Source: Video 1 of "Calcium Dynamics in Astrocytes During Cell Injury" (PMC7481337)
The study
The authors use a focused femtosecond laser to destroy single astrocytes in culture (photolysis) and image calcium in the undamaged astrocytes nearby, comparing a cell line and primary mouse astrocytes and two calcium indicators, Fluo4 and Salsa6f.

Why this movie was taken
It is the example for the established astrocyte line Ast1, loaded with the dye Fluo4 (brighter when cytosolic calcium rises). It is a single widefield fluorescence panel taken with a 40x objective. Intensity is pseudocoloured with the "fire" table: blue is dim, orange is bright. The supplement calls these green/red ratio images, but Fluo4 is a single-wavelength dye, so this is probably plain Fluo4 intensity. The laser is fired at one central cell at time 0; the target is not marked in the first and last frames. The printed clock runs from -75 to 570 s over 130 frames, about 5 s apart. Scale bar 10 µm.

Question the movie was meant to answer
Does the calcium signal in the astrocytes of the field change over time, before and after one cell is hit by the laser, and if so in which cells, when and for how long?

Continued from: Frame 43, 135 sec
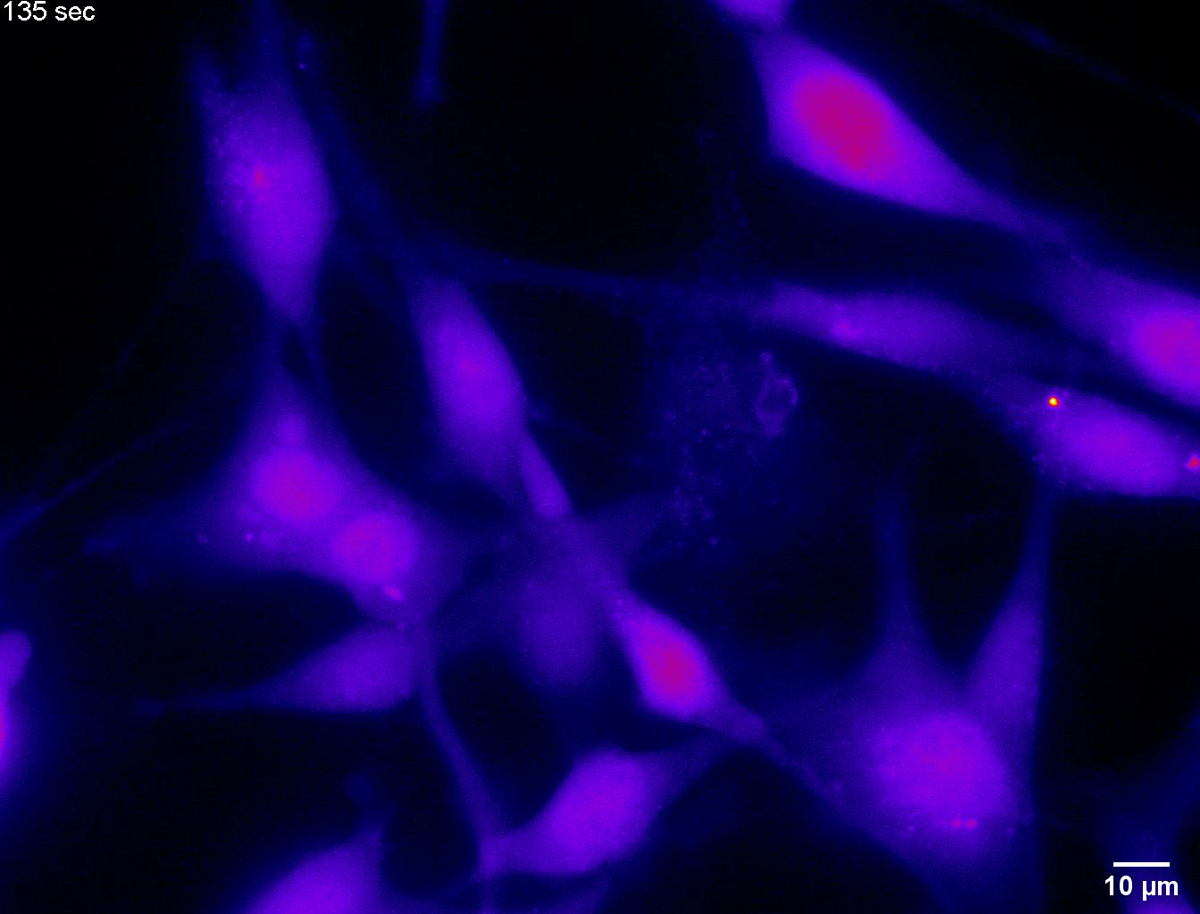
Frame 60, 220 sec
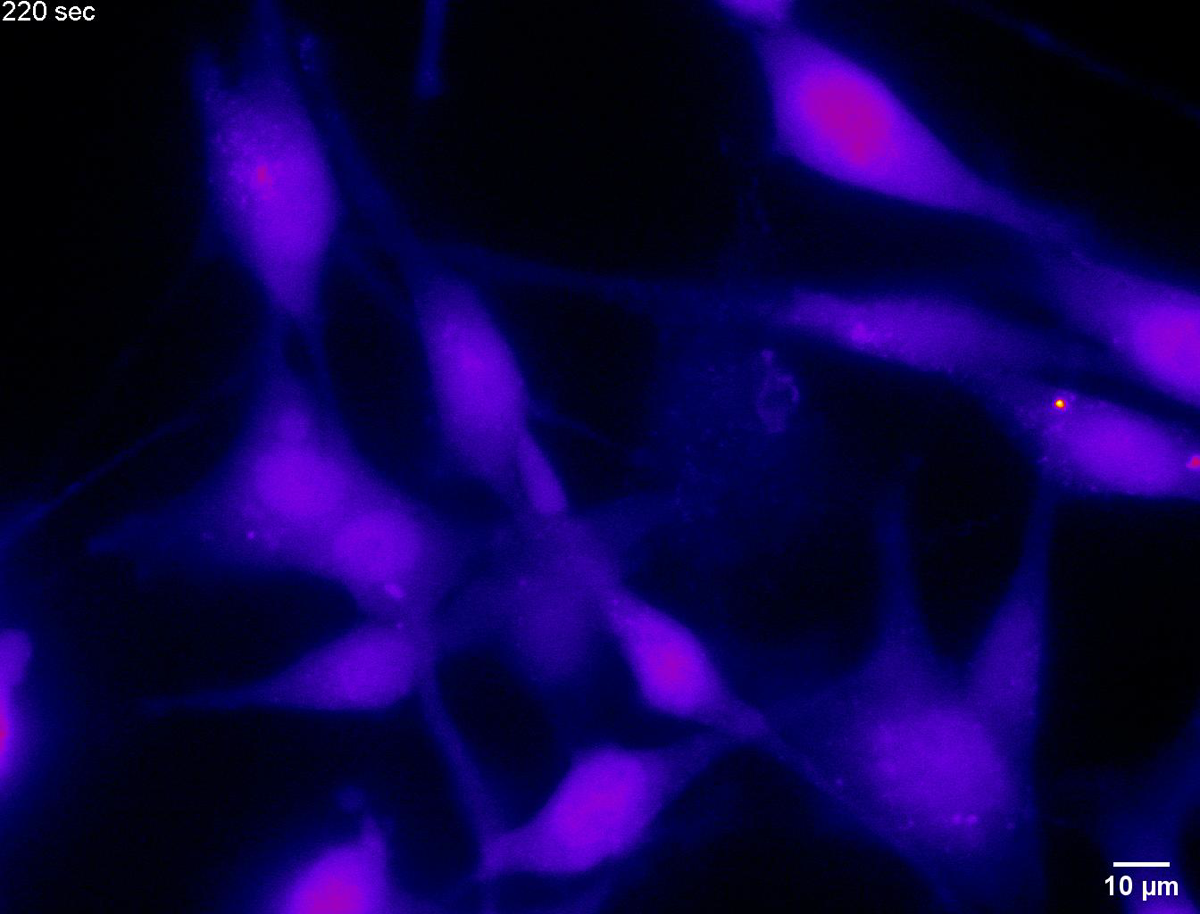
The surviving astrocytes continue to make separate calcium transients, now mostly small. In the large lower-right cell, the partial recovery noted at 135 s becomes another transient, which peaks near 145 s, is mostly gone by 165 s and near its floor by 180 s. It edges up slightly by 220 s. Its previous flare was near 95 s, so this cell probably alternates IP3-driven release with pump clearance and a refractory period, though two intervals cannot establish a regular rhythm. The lower-edge cell climbs again from about 160 s and stays raised from about 185 to 220 s, when the large cell is quiet, so the two do not share one trigger. Two weaker rises also appear: the left spindle cell swells gently around 185 to 200 s, and the broad left-hand cell rises about 10% to 210 s, again in both nuclear regions.

The compact, upper-right and speck-side cells peak between about 140 and 180 s and then fade slowly. This could be calcium settling toward rest, with bleaching or dye loss contributing. The granules of the dead cell also dim. No coordinated second response to the injury appears.

The spindle cell bordering the dead cell starts to withdraw from it: its near end and the bright grain within shift by about 3 µm or more while the dead cell's ring stays put. It is probably retracting after losing its neighbour, though ordinary migration would look the same.

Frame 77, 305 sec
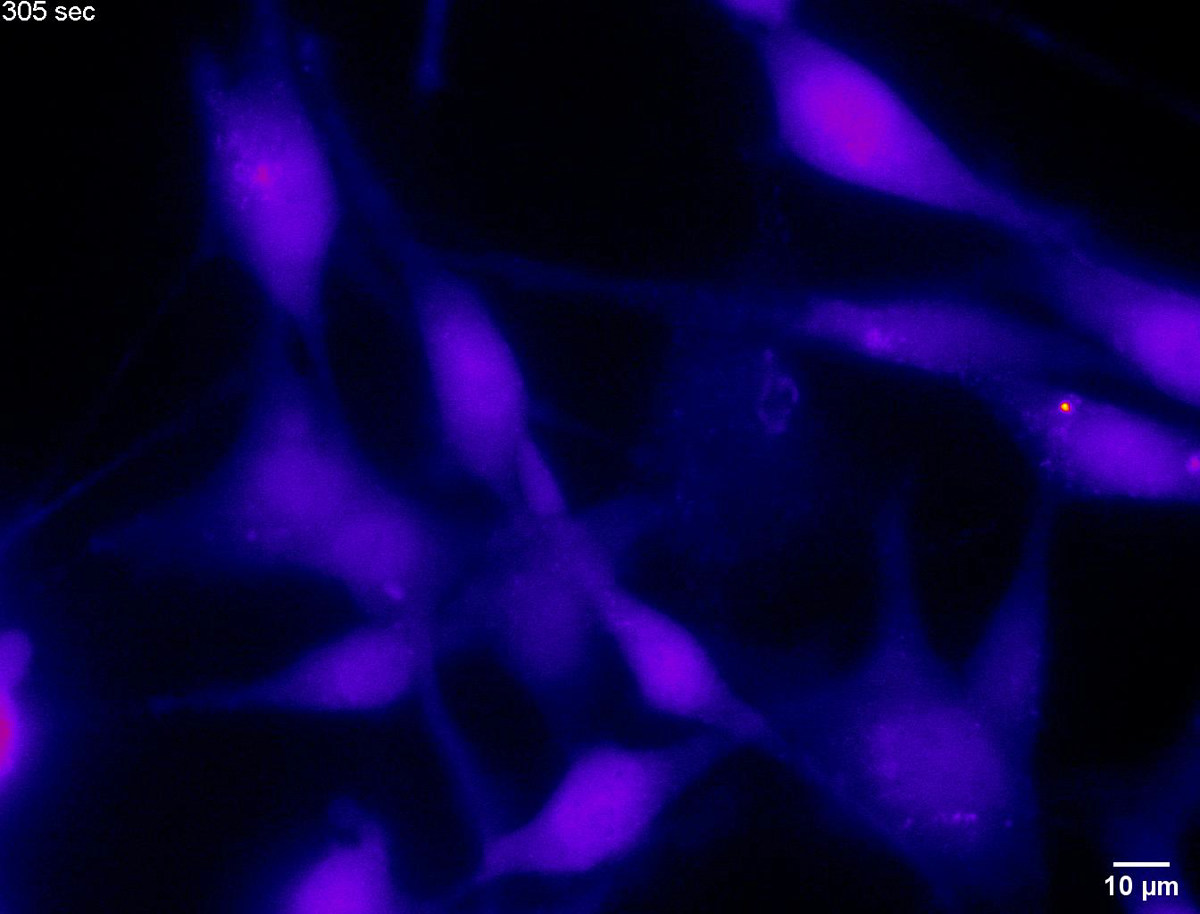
The surviving astrocytes have gone quiet: the lower-edge cell finishes its last transient by about 235 s, and from then to 305 s no cell fires a clear one. The broad left-hand cell dims by about a quarter, both nuclear regions together, and the large lower-right cell does the same, so its slight upturn at 220 s did not become a third flare. The upper-right cell sinks more slowly.

The upper-left cell and the spindle cell just left of the cluster lose no more than about 5%, while the left spindle cell loses about 14%, so uniform bleaching alone does not explain the uneven decline. More likely, SERCA and plasma-membrane pumps are bringing the recently active cells closer to rest, with some bleaching or dye loss added. IP3 production has probably fallen as spilled ATP is diluted or broken down, but spontaneous firing was irregular, so this may be only a pause.

The cell between the target and the compact cell has nearly stopped dimming, which makes a continuing dye leak less likely. The spindle cell bordering the dead cell keeps withdrawing, by another 3 µm, still holding its dye. The dead cell remains a faint ghost.

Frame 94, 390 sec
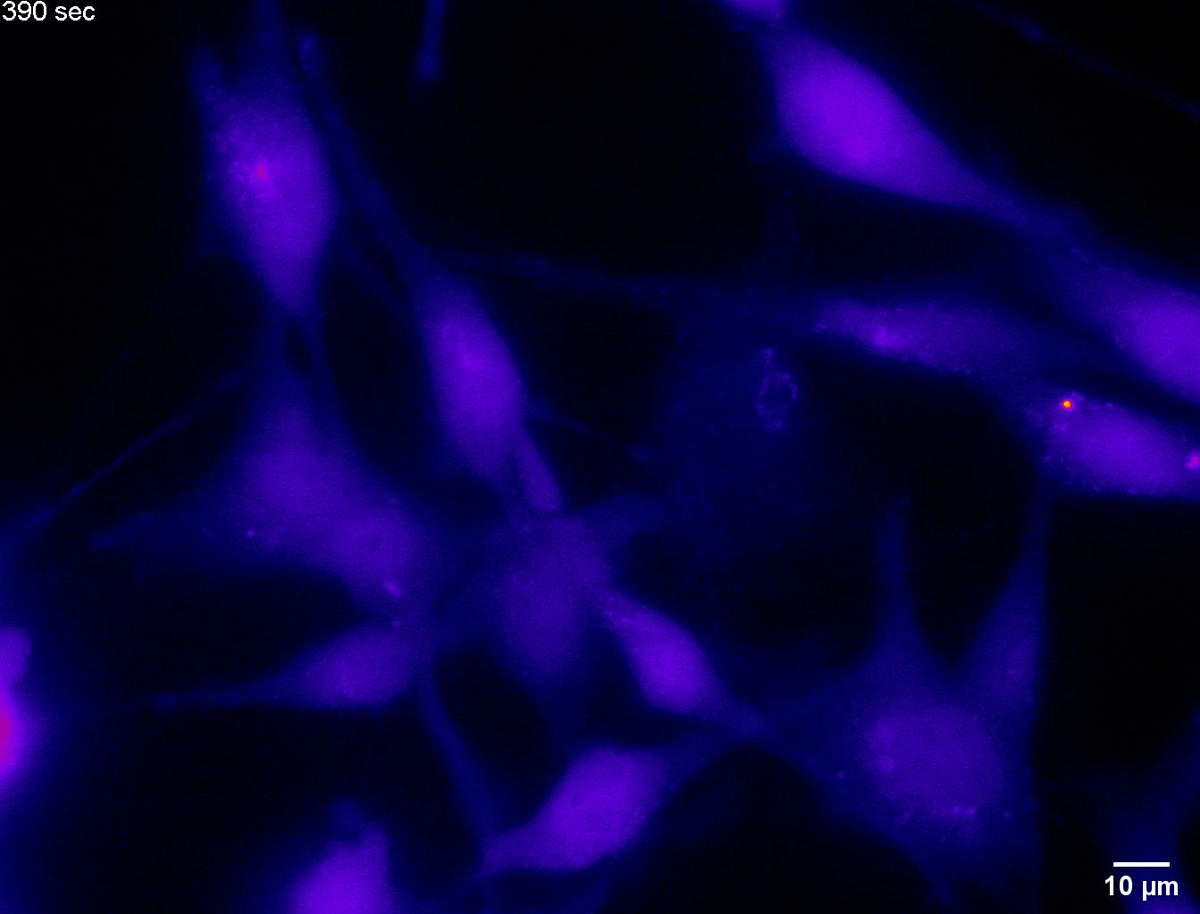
The surviving astrocytes stay quiet: the only rise between 305 and 390 s is a weak one, about 15%, in the narrow cell beside the large lower-right one at roughly 320 to 350 s. The lull now spans about 155 s, longer than the entire 75 s before the laser, in which most cells flared at least once. A brief pause therefore looks less likely, and the network has probably entered a less excitable state. IP3 production may have fallen as ATP was broken down or P2Y receptors desensitised, or stores may be only partly refilled; Fluo4 cannot separate these.

The remaining change is a slow, shallow dimming shared by most cells, now including the upper-left cell that held nearly steady before, and by the dead cell. With no strong transient left to clear, bleaching or gradual dye loss becomes a stronger explanation than continuing pump activity. The survivors keep most of their dye, so their membranes are probably intact and the silence does not look like delayed death. The spindle cell bordering the dead cell is still drawing back, now more slowly.

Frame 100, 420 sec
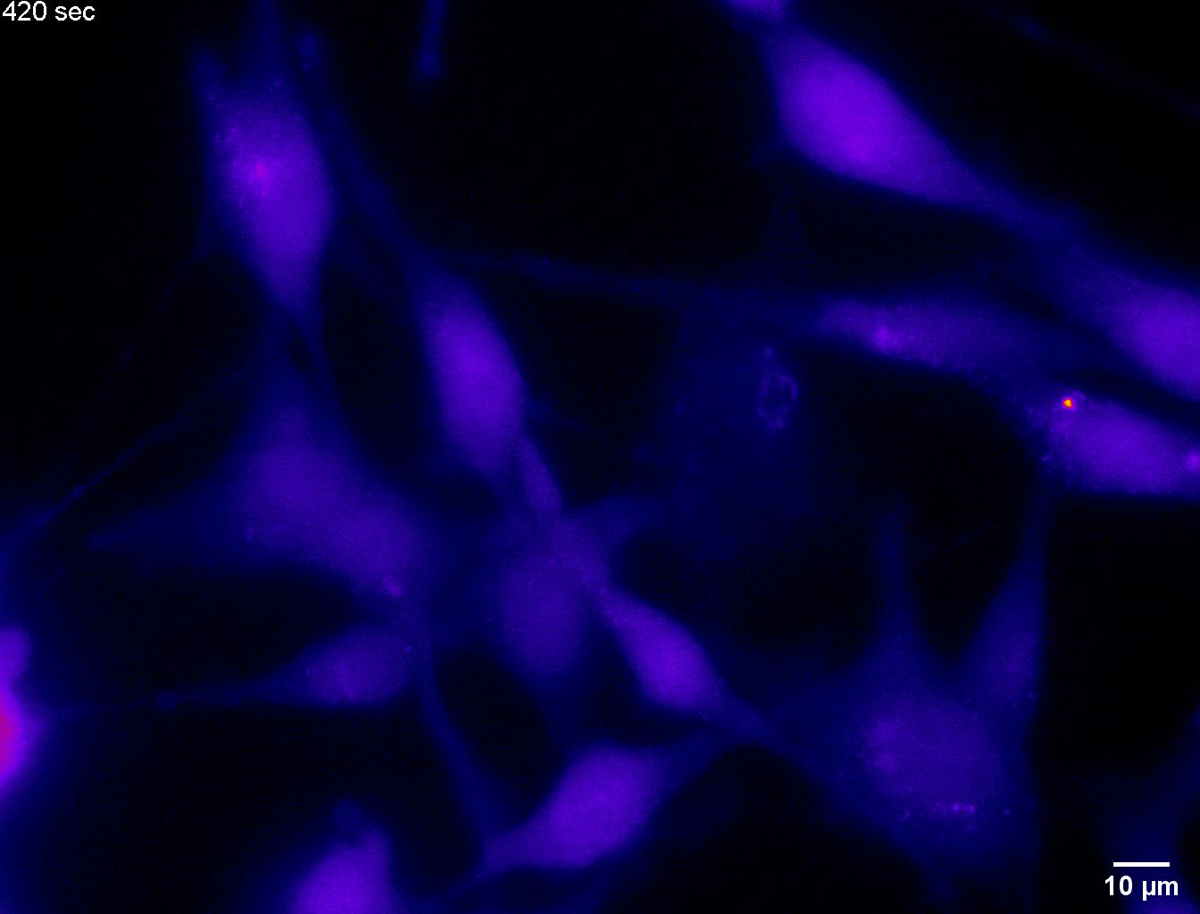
The surviving astrocytes remain quiet for another 30 s, with no clear calcium transient in any of them, extending the lull to about 185 s. IP3 production has probably stayed too low to trigger release from the endoplasmic reticulum, but this signal cannot show whether the stores are full and ready to fire again.

The slow decline is uneven. The broad left-hand cell, in both nuclear regions, the large lower-right cell and the left spindle cell dim by more than 10%, whereas the upper-left, upper-right and compact cells nearly hold. Shared bleaching alone would not predict that difference, so a small residual fall in calcium or some dye loss may add to it. A slight focus shift could also contribute, since the cells differ in thickness. The survivors keep their dye, and the dead cell remains a faint ghost, so neither delayed death nor recovery is visible.

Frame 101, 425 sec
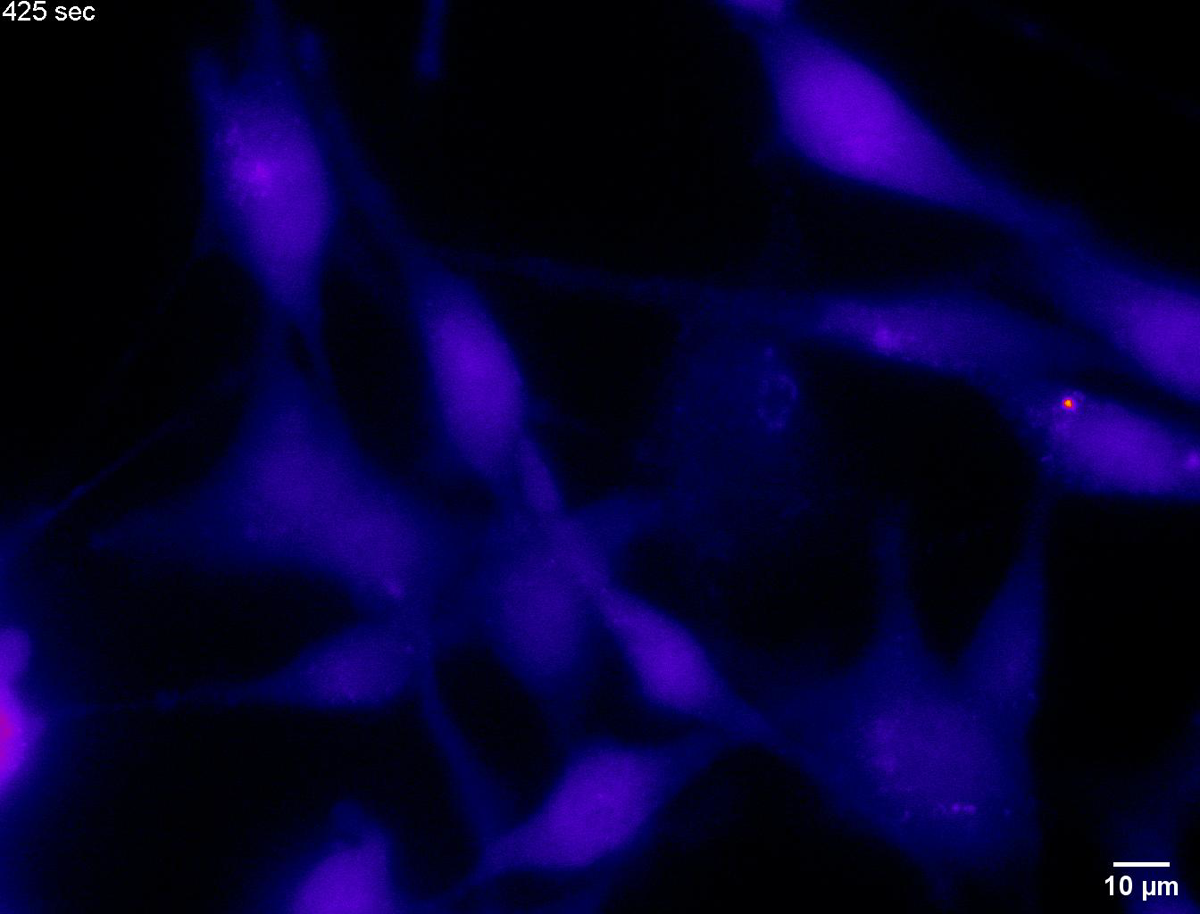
The surviving astrocytes stay quiet over these 5 s, with no cell firing a calcium transient, so the lull simply continues.

Fluo4 drops by about 8 to 14% in every survivor at once, with no exception, and the ghost of the dead cell drops with them. The dead cell can no longer pump calcium, and cells that have so far changed at their own rates would not fall together in a single step, so this is better explained by a change in illumination or recording than by calcium clearance. It says nothing about the earlier, uneven dimming of the broad left-hand cell, but levels before and after this step cannot be compared directly.

The survivors keep their shape and their dye, which fits intact membranes and calcium near rest. Five seconds is too short to tell whether their stores could support another round of firing.

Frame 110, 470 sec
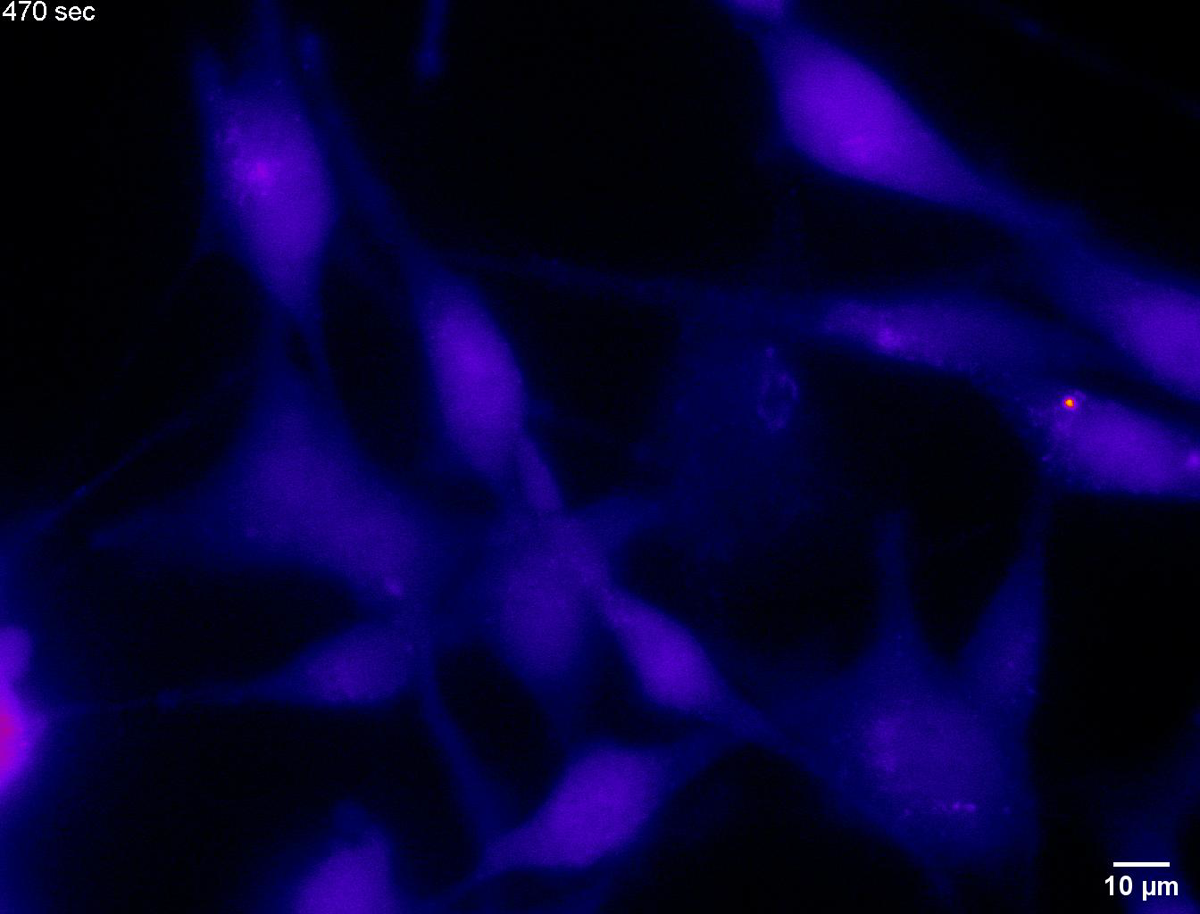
The surviving astrocytes remain at rest, and none fires a calcium transient in these 45 s, so the lull has now lasted about 235 s. From 430 to 465 s, Fluo4 in almost all cells changes by less than 5%; only the lower-edge cell loses about a tenth. Calcium leak and pumping are probably close to balanced, with IP3 too low to trigger release, and any continuing bleaching or dye loss must be slight. At 470 s all survivors look a little brighter, but the dead cell brightens too, so this is a recording or illumination flicker and not a calcium rise.

The cell at the lower-left edge stays the brightest survivor, without the rise and fall of a transient. Its body now has a clear outline and a thin process, so more of it lies in view than before; it may simply be a thick, well-loaded cell, but Fluo4 alone cannot exclude sustained high calcium. The dead cell's crumpled ring persists, so there is still no sign of delayed death or recovery.

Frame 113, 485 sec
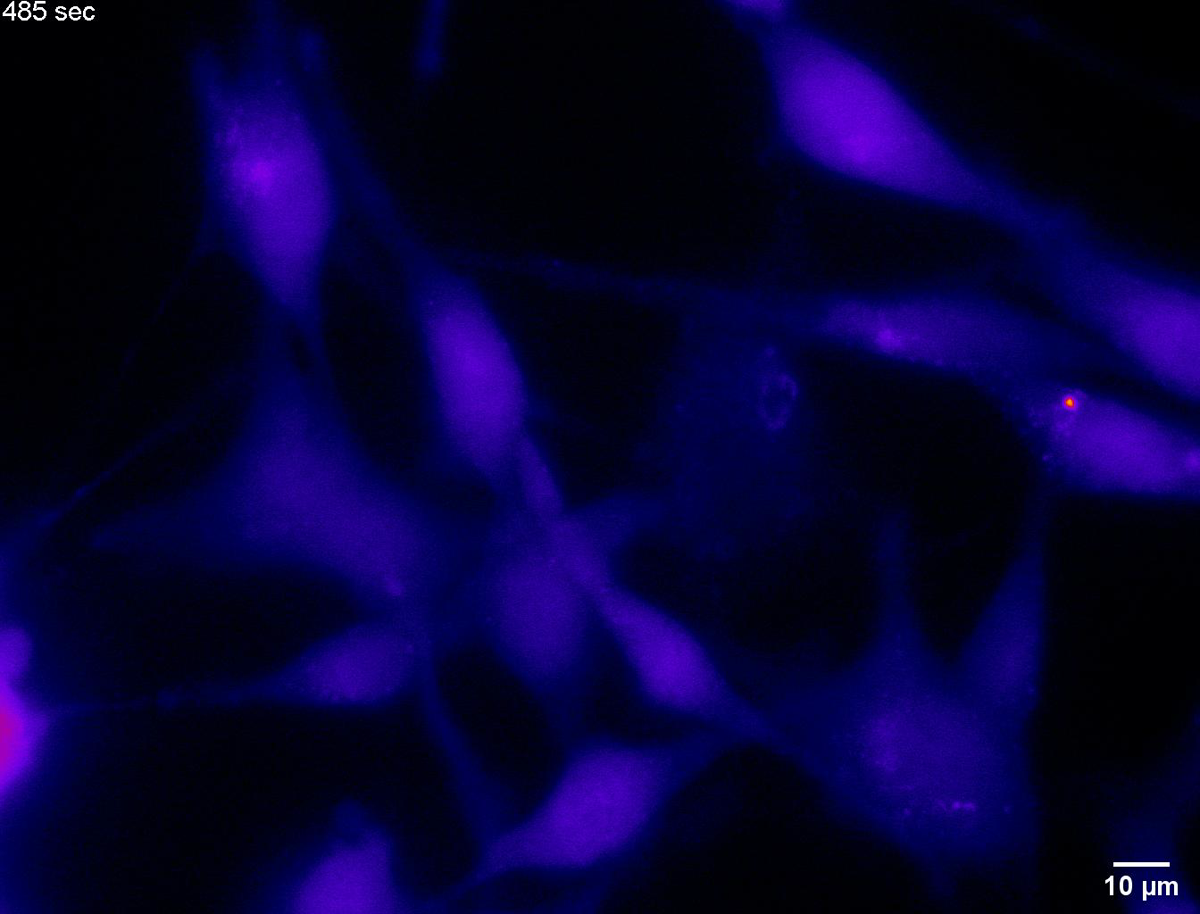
The surviving astrocytes stay at rest for another 15 s. No cell fires a calcium transient, so the lull now spans about 250 s. All survivors dim by roughly a tenth at 475 s and return together at 485 s, but the dead cell dips and returns with them, so this is a change in illumination or recording rather than a shared calcium signal. Compared with 470 s, Fluo4 in the upper-left cell, the broad left-hand cell below it and the large lower-right cell is unchanged to within about 2%, as expected if calcium leak and pumping remain nearly balanced.

The thin process running down from the upper-left cell follows the same dip and return as its cell body, so there is no evidence of a local calcium rise in it, although fine processes can signal independently of the cell body in other astrocytes. The cell at the lower-left edge keeps its high signal without a transient, and the dead cell's ghost persists.

